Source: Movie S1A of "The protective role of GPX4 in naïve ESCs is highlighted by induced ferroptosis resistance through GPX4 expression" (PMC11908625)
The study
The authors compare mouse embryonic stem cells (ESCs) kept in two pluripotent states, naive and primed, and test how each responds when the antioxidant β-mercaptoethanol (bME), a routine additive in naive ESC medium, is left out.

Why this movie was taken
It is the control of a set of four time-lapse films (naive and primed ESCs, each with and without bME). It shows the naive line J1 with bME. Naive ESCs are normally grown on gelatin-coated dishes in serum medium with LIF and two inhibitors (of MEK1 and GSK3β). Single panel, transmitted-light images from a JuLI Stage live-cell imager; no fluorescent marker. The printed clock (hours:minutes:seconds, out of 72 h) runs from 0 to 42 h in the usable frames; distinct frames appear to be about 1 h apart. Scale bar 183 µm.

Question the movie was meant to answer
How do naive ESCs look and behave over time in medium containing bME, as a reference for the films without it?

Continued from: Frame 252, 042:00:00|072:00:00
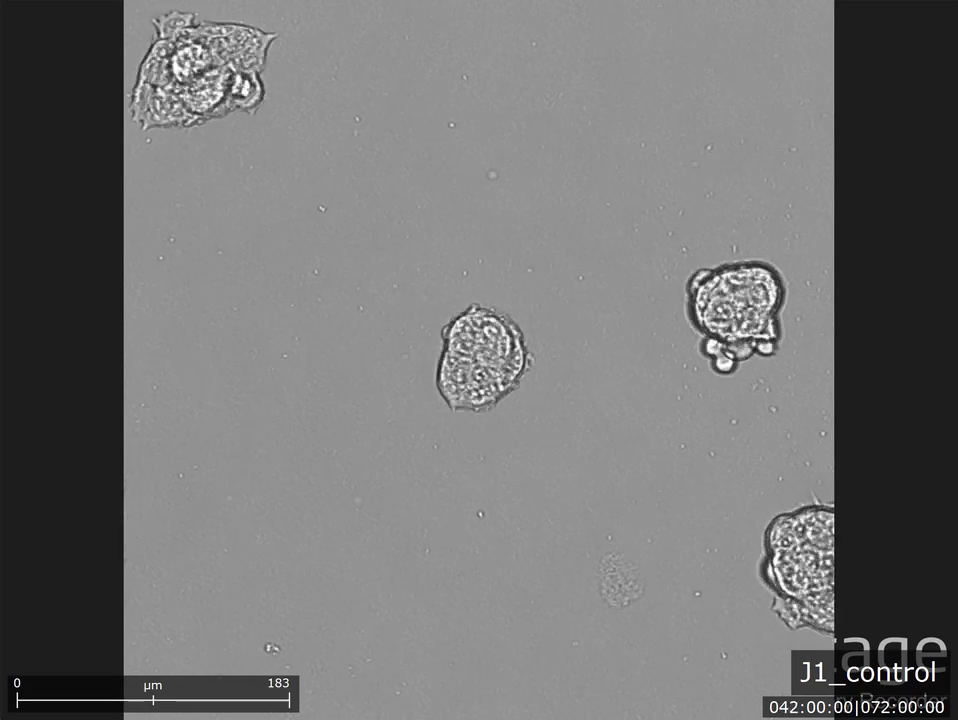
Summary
J1 naive ESCs self-renew under LIF and the two inhibitors, while bME is known from other work to help cells take up cysteine. At 0 h the field holds a few small, mostly rounded cells and one tapered body, probably a single attached cell. They settle and enlarge over about 6 h. From 7–12 h several round up, bleb and re-form as broader bodies, probably dividing, and similar episodes recur at about 16–18 h and 21–26 h. Cells stay together, probably through E-cadherin, so each group becomes a small colony: internal boundaries are clear at the upper left by 20 h and in the central group by 23 h.

After 28 h episodes come closer together in the central and lower-edge groups, as expected when cells fall out of phase, while the upper-left and right-hand groups keep a rhythm of about 8–9 h to the end. Colonies switch between spread sheets with pointed protrusions (32 h) and thick-rimmed domes (38 h), probably as cortical tension and cell–cell adhesion compete with grip on gelatin. By 42 h four multicellular groups remain; the right-hand one is blebbing, and the upper-left and lower-edge ones carry raised or bulging cells.

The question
The movie answers the question partly. With bME, these cells adhere slowly, survive, divide repeatedly and grow into compact or spread colonies, with transient blebbing that usually resolves. Comparing 0, 12, 19, 32 and 42 h shows this best: the central cell, about 19 µm wide at 0 h, becomes a colony of roughly 57 by 70 µm, and the three groups fully in view each enlarge their footprint about eight- to ninefold. Growth is clear, but divisions are inferred from hourly shapes and cells cannot be counted in domes. Only four groups are followed, one cut by the field edge, and nothing reports redox state, pluripotency or death. The usable film stops at 42 h, and bME's effect can be judged only against the matched film without it. There, two groups lobe and enlarge in a similar way at first, then break into granular remains at 24 h and about 30 h and do not recover by 41 h. Recovery, rather than blebbing itself, is what marks the control.

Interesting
First, blebbing is violent and recurs about every 8–10 h in every group. It could mark cytokinesis under high cortical tension. This is faster than the 12–14 h doubling reported for mouse ESCs [PMC5658514], and in other work blebs are rare in wild-type naive ESCs [PMC8807836], so stress or incomplete division remains possible. I am moderately confident; the right-hand cluster's 42 h outcome is unseen. Imaging every few minutes with H2B and caspase reporters would separate division from death.

Second, colonies alternate between dome and sheet, and neighbours differ at the same time (32 h). Spreading often follows a lobing episode (upper-left group at 9, 26, 34 and 42 h), but not always, since that group compacts at 18 h. The switching is clear, its cause is not. It could reflect changing cortical tension or adhesion, or fluctuating pluripotency state. Laminin coating or mild myosin inhibition would test mechanics, and a Rex1 or Nanog reporter would test state.

Third, the cells without bME fail only after a day or so, and one or two lobing episodes. They may exhaust a store of cysteine and glutathione that growth keeps diluting; with only two groups in that film, chance or handling could also explain the timing, so my confidence is low. Following glutathione over time, and adding a ferroptosis inhibitor to cells without bME, would test this.

